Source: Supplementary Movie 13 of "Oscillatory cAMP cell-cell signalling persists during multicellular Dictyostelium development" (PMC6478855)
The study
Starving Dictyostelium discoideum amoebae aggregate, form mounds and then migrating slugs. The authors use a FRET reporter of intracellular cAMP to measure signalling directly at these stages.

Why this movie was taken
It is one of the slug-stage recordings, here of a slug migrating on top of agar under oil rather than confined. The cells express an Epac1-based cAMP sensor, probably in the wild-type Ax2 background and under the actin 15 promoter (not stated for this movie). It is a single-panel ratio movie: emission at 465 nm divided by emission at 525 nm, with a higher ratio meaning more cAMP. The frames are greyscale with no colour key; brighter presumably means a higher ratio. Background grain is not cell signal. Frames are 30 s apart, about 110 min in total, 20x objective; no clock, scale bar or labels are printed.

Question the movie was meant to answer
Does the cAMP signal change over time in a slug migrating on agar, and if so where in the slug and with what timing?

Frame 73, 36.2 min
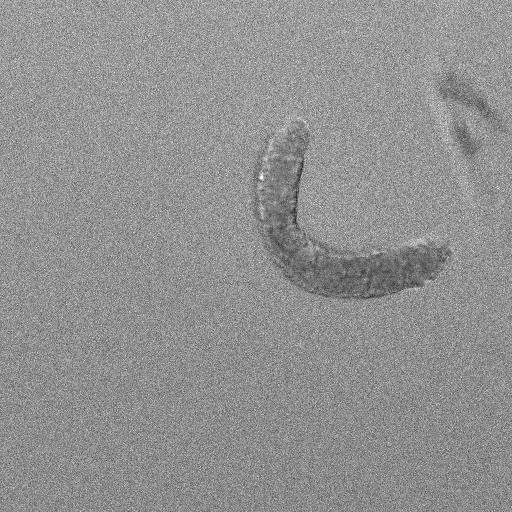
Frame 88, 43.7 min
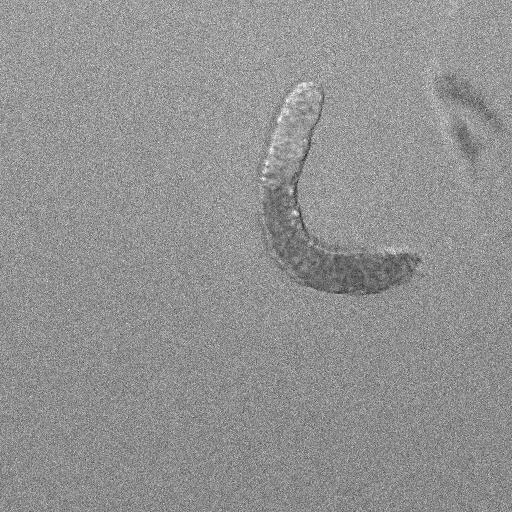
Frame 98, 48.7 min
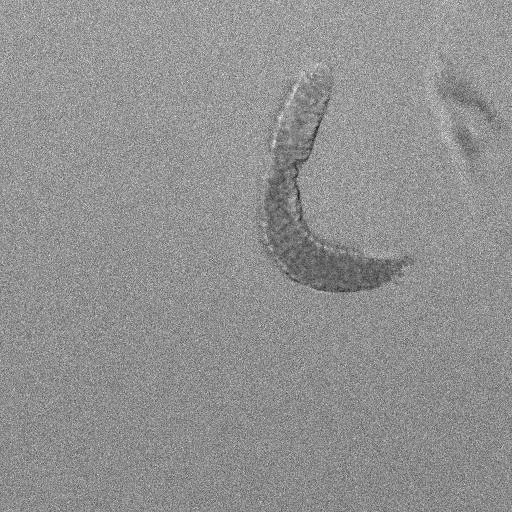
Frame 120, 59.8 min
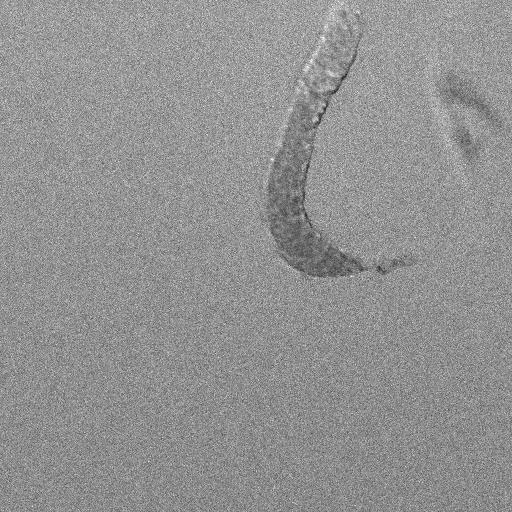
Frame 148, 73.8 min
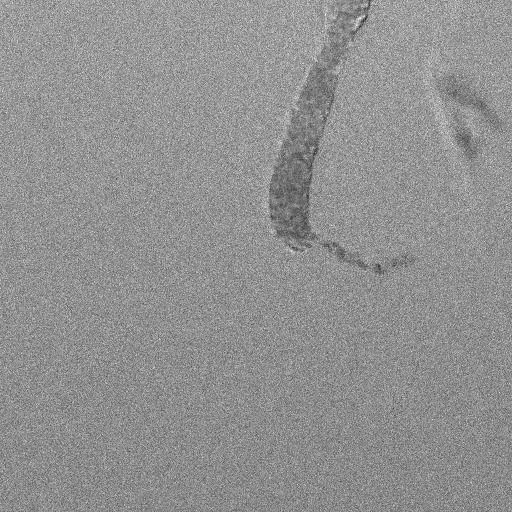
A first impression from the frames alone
The front changes from long plateaus to short, tip-led pulses within one cycle near 50 min. Frames and earlier notes: four long high phases end near 8, 22.5, 36 and 48.5 min. The front then brightens by 53 min and falls repeatedly near 54, 59.5, 66 and 71.5 min, so the spacing drops from about 13-14 min to about 5.5-6.5 min in the same tissue. The background predicts no change of mode within a slug. Inference: the tip pacemaker or the recovery of the front cells has two regimes. Possible triggers that coincide are straightening of the slug, the new constriction and the first thinning and shedding at the rear. The tip leaves view by about 61 min and this is one slug, so the cause is open.

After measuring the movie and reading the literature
Slug front's cAMP rhythm abruptly speeds up once
In one crawling slime-mould slug, the front's cAMP signal fell at three intervals of about 13-14 minutes and then, from about 49 minutes, at four intervals of 5.5-6 minutes; the paper's own graph shows the start of this without comment, and a second slug mixes long and short intervals instead of switching once.

What cannot be tested comes first. The movie is a finished ratio, so without the two raw channels a uniform height change cannot be fully excluded. There is one transition in one slug, the tip leaves view at about 60 min, and no cause can be tested.

Within those limits the change is there. The front's signal falls at 7.7, 22.2, 35.7 and 48.5 min, then at 54.0, 59.5, 65.6 and 71.3 min; intervals go from 14.5, 13.5 and 12.8 min to 5.5, 5.5, 6.1 and 5.7 min. A search for drops of at least 10 grey levels finds these eight and no others, and all eight run across both sides of the front together, which argues against sideways tilt. Background is flat. The main rise shortens from 3.5-6.5 to 1-2 min.

Parts of the description need narrowing. Leading from the tip is not special to the fast epoch, because the first two long falls also start there. The first two short falls are weaker, and fade toward the rear. The last two were measured behind the tip, with approximate flow tracking. The slow intervals and rises were already shortening, and the first, cut-off cycle also rose quickly.

The two-regime reading is not established. With the change point free, p is 0.06, and one mode of interval is not rejected (p = 0.09 for this slug, 0.11 for both on-agar slugs). The one other on-agar slug, Movie 14, alternates 11.5, 6, 10 and 6.5 min rather than switching once. A confined slug, Movie 11, shortens only from about 4.4 to 3.5 min. Irregular timing is enough to explain the data. Straightening mostly came before the step, and speed shows no clear step, but with one event no trigger can be judged.

The source paper plots most of this. Fig. 8c shows the long cycles and first two short pulses of the same slug, to 60 min. The text gives a range of 4 to 15 min and lengthening with age, and does not mention the shortening; Fig. 10's on-agar range starts near 6.8 min. Mutant aggregates are shown changing from slow to fast signalling. Another group found no cAMP period in slugs.

Conclusion: a real shortening in one slug, mostly in the paper's own figure, and a new case of a known irregularity. A tip with two stable modes remains possible, about 20%. The deciding test is several slugs followed at the tip with both channels saved, and intervals scored for switching against alternation.

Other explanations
1. Ordinary irregularity of on-agar slugs, about 60% as a sufficient account. For: paper's text says 4-15 min and 'somewhat less regular'; Movie 14 alternates; one mode not rejected. Against: 3 long then 4 short in order, p = 0.06.
2. Stable two-mode oscillator or pacemaker switch, about 20%. For: similar interval classes in 2 of 2 on-agar slugs; mutant cells change mode (Figs 5d, 6). Against: 1 transition, alternation in the other slug, a 10 min interval between the classes, bimodality not significant.
3. Hidden fast pulses with skipped falls, below 10%. Against: only one dip of 2.1 grey levels in the slow plateaus, while the same filter finds 14-31 in the fast epoch. Smaller ripples possible.
4. Height, tilt, focus or registration artefact, about 10-15%. For: no raw channels; texture-ratio r = 0.43. Against: sideways tilt predicts opposite or unequal sides, but the two sides move together (0.95); similar falls in Movie 14. A uniform height change is not excluded.
5. Change of tissue in view after 60 min: cannot explain 54 and 59.5; may affect sizes at 65.6 and 71.3.
6. Trigger by straightening, constriction, shedding or speed: cannot tell (n = 1). Bend near the front had mostly gone by 42 min (73 to 4 degrees), before the step; speed shows no clear step, 4.3-6.2 px/min before, 5.0 across, 7.4 for 54-59 min.

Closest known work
Nearest: PMC6478855 (opened), the source itself: same slug, same trace to 60 min, 4-15 min range stated, and slow-to-fast change shown in tgrB1-/tgrC1- aggregates (Fig. 6). Left as new: the within-slug shortening is not remarked on, the two later falls are not plotted, and the first short pulses reach less far back. PMC6345914 (passages opened): cAMP oscillation fades with no detectable period in slugs; no mode change. PMC9300675 (passages opened): calcium bursts spread from slug tips and follow touch, without a cAMP response to touch; different signal. PMC11829771 (abstract only): optogenetic control of cAMP frequency. Dormann and Weijer's optical-density work in slugs was searched for and not found in the open library, so untested.

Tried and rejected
First midline tracker lost the tip at 24-27 min and some widths failed; replaced in a check, width-based constriction timing dropped. Hidden fast pulses in slow plateaus: none found. Sideways tilt: not supported. Two interval classes: not significant. Movie 14 after about 45 min not scored, as the front saturates and leaves view. Movie 12's file duplicates Movie 15. Raw channels not available.

